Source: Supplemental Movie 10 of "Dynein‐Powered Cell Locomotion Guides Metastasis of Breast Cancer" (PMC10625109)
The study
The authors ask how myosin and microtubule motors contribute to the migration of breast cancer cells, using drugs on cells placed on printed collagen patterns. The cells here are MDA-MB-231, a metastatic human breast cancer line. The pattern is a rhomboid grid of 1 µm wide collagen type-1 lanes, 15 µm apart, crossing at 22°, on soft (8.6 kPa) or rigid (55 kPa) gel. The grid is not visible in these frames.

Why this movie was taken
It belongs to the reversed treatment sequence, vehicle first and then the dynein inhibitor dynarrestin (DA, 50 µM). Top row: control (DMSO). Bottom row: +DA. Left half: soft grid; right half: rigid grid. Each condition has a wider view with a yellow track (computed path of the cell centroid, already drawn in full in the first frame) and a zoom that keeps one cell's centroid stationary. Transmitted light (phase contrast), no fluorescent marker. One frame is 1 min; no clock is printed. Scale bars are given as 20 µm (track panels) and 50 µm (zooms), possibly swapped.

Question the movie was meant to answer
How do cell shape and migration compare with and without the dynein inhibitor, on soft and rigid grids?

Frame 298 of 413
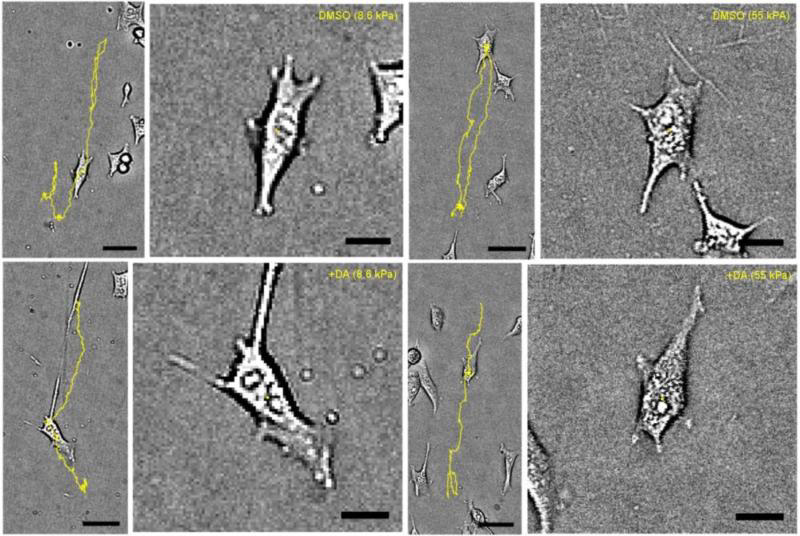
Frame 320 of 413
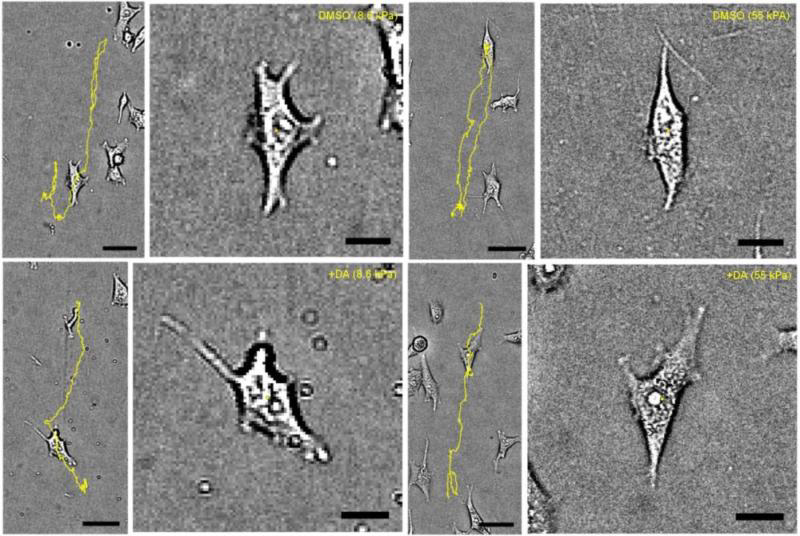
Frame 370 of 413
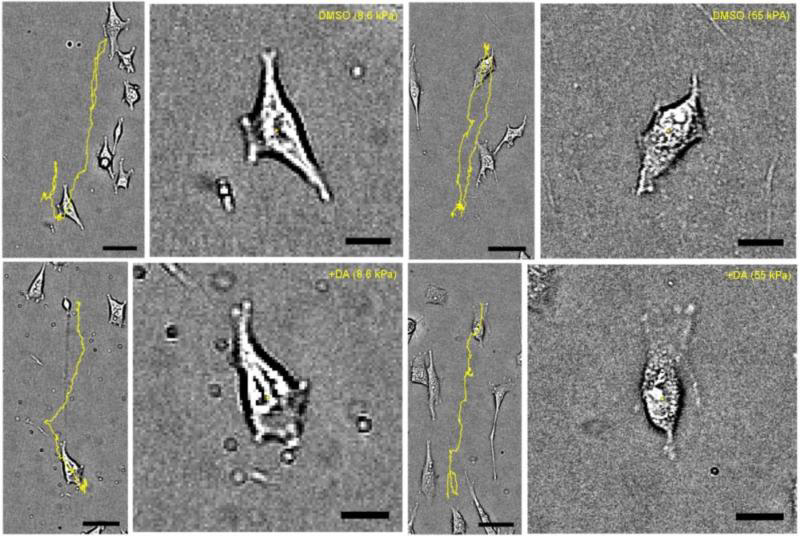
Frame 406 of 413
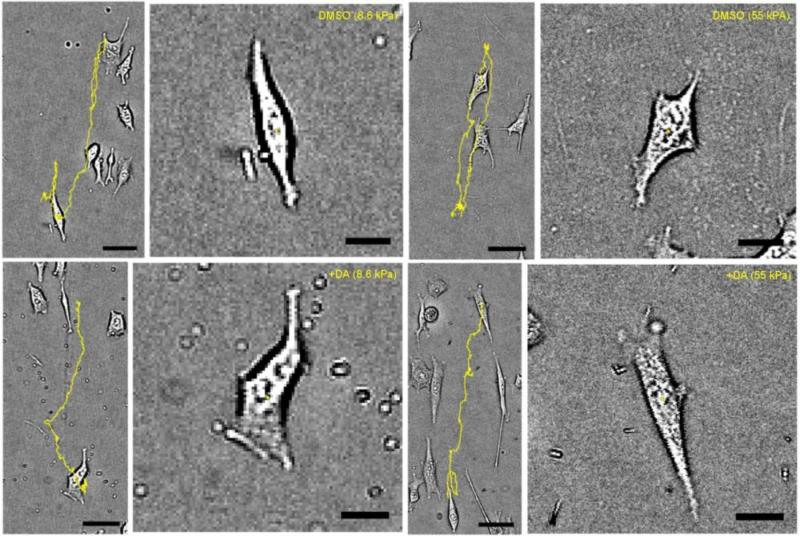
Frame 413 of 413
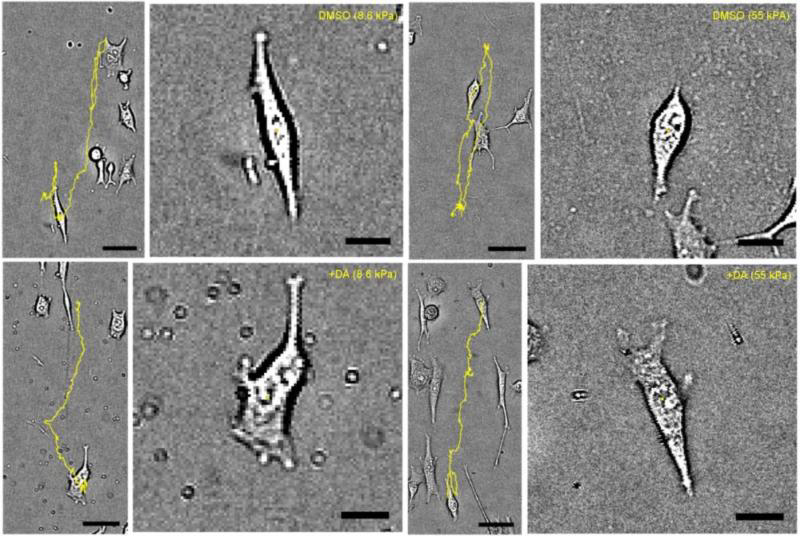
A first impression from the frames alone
A severed arm rounds up, waits and re-spreads as a spindle along the old path. Seen: the outer part of the arm shortens after frames 316-317, is a small round body by about frame 337, and re-spreads from about frame 372 into a thin spindle. Established knowledge: fragments without nuclei can adhere and migrate. Inference: here the cell's own opposed pulling made the fragment, with no surgery or drug-induced enucleation, and it recovered adhesion and an axis after roughly half an hour with dynein inhibited. This might be a way for spread cancer cells to shed motile fragments. Absence of a nucleus is inferred from its origin and size.

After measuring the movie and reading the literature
A torn-off cancer cell arm crawls and re-spreads
In one recorded event, a breast cancer cell crawling away from its own stuck arm tore the arm off, and the severed piece, which probably had no nucleus, rounded up, crept along a neighbouring line and stretched out again over the next 100 minutes.

The event is real, and it is one event: 1 of 4 tracked cells in this movie, 0 clear repeats in five other movies, sparsely sampled. None of those five is dynarrestin alone, so neither frequency nor drug dependence can be stated. There is no nuclear label.

In the dynarrestin, soft-gel track panel, the tracked cell lays out an upward arm that starts as a flat, pale fan (frames 118-177) and is drawn into a long tube while the body travels down. The middle thins to a thread by about 290. The halves appear separate by about 304, and the lower stump springs back at 312-314. Between 316 and 317 the outer anchor fails and the severed piece collapses in one minute towards its torn end. By 337 it is compact. One-minute steps to 345 and two-minute steps afterwards show the same object.

Two details of the first description need correcting. The piece does not simply wait: from 338 to 362 it moves about 26 µm in 24 minutes, about 1.1 µm/min, if the scale bars are swapped as the magnifications imply. That is similar to whole-cell speeds in the paper, about 0.8 µm/min. Active crawling is likely, but elastic pull by its thin forward process is not excluded. And it moves on a neighbouring line, about 10 px from the arm's own. It then pauses and lengthens from 23 to about 54 µm between 374 and 394, before visible contact with another cell.

Lack of a nucleus is inferred from the flat origin of the arm, the narrow tube, the ovals remaining in the body, and a round diameter about 0.65 of rounded neighbours. Interior texture did not separate the piece from neighbours. Another arm of the same cell, parted at about 347-357, left only an inert remnant.

The paper's text, legends and Figure 3 do not mention it; they report bead-like fragments only after nocodazole on blebbistatin-treated cells. Figures 2, S2a and S4a were not opened.

The kind of event is known. Blebbisomes, also from MDA-MB-231 cells, are motile pieces without a nucleus that form when a retracting cell leaves a part attached and the connecting tube is cut. Dendritic cells with disturbed microtubules or lacking Lfc tear into migratory cytoplasts. What remains is one example of line-guided re-elongation in medium with a dynein inhibitor. Nuclear labelling and counts of self-severing per cell-hour in control and dynarrestin would test it.

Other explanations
1. A small neighbouring cell mistaken for the fragment: about 0.02. One-minute tracking through severing and rounding, then two-minute steps, leaves no room for a swap.
2. The distal swelling holds a nucleus or micronucleus, making this unequal cytofission: about 0.1. For: swelling, no label. Against: it is small and the arm starts as a flat fan.
3. Passive pull or recoil instead of crawling for the 338-362 move: about 0.2. For: a thin process runs ahead and could shorten elastically, and the body is round. Against: steady movement over 24 min; the fixed streak left of the track stays in place, so stage drift is not the cause. Passive recoil does explain the one-frame shortening at 316-317.
4. The final elongation is pulling by the cell above: about 0.15 for the part after about 398; lengthening at 374-394 precedes visible contact.
5. A dynarrestin-specific effect: cannot be tell with one event. Rod-like remnants also appear with blebbistatin plus kinesore in Movie 11, but do not re-spread in the sampled frames.

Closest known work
Nearest: PMC11906356 (opened by passages), Blebbisomes, Nat Cell Biol 2025. Same: MDA-MB-231 among the cells; motile pieces without a nucleus, mean 10.9 µm in that line, up to 20 µm overall; formed in a single retraction event in which a part stays attached and the connecting membrane tube is severed; needs myosin IIB. Differs: active blebbing defines them, none is visible here at this resolution; the piece here (17 µm with halo) is larger than their mean; the passages read do not describe re-spreading into a spindle on a line.
PMC7265309 (opened by passages), dendritic cells: competing protrusions rupture the cell 'into motile pieces' after nocodazole; Lfc loss gives 'auto-fragmentation into migratory cytoplasts' in more than 25% of cells. Same: self-pulling makes migrating fragments. Differs: leukocytes in branching channels, no dynein inhibitor.
Not opened, seen as abstracts: PMC7500557, nucleus suggested dispensable for polarisation and 1D and 2D migration; PMC2645504, model of locomotion and cytofission; PMC9817827, migrasomes, on breaking retraction fibres.
Left as new: one example of line-guided re-elongation of such a piece, in medium with a dynein inhibitor.

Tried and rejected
First segmentation returned nothing because hole filling took in the white-framed panel; repeated on a cropped panel, where it finds fragment and rounded neighbours alike.
Interior texture as a test for a nucleus came out against its use: core SD is 78-84 in the round piece for most frames and 61-81 in rounded neighbours, because the halo dominates. It gives no support for lack of a nucleus.
A small rounded body in Movie 9 with blebbistatin (frames 140-180) parts from a neighbour, rounds and leaves the view; its origin was not established, so it is not counted.
The long tie in the rigid control (frames 200-290) joins two cells, probably daughters of the round cell seen at 40-90, and is not a fragment.
The same dynarrestin cell also parts from its left arm at about 347-357; the remnant stays thin and inert. So not every piece this cell leaves recovers. Similar inert streaks are present from frame 1.

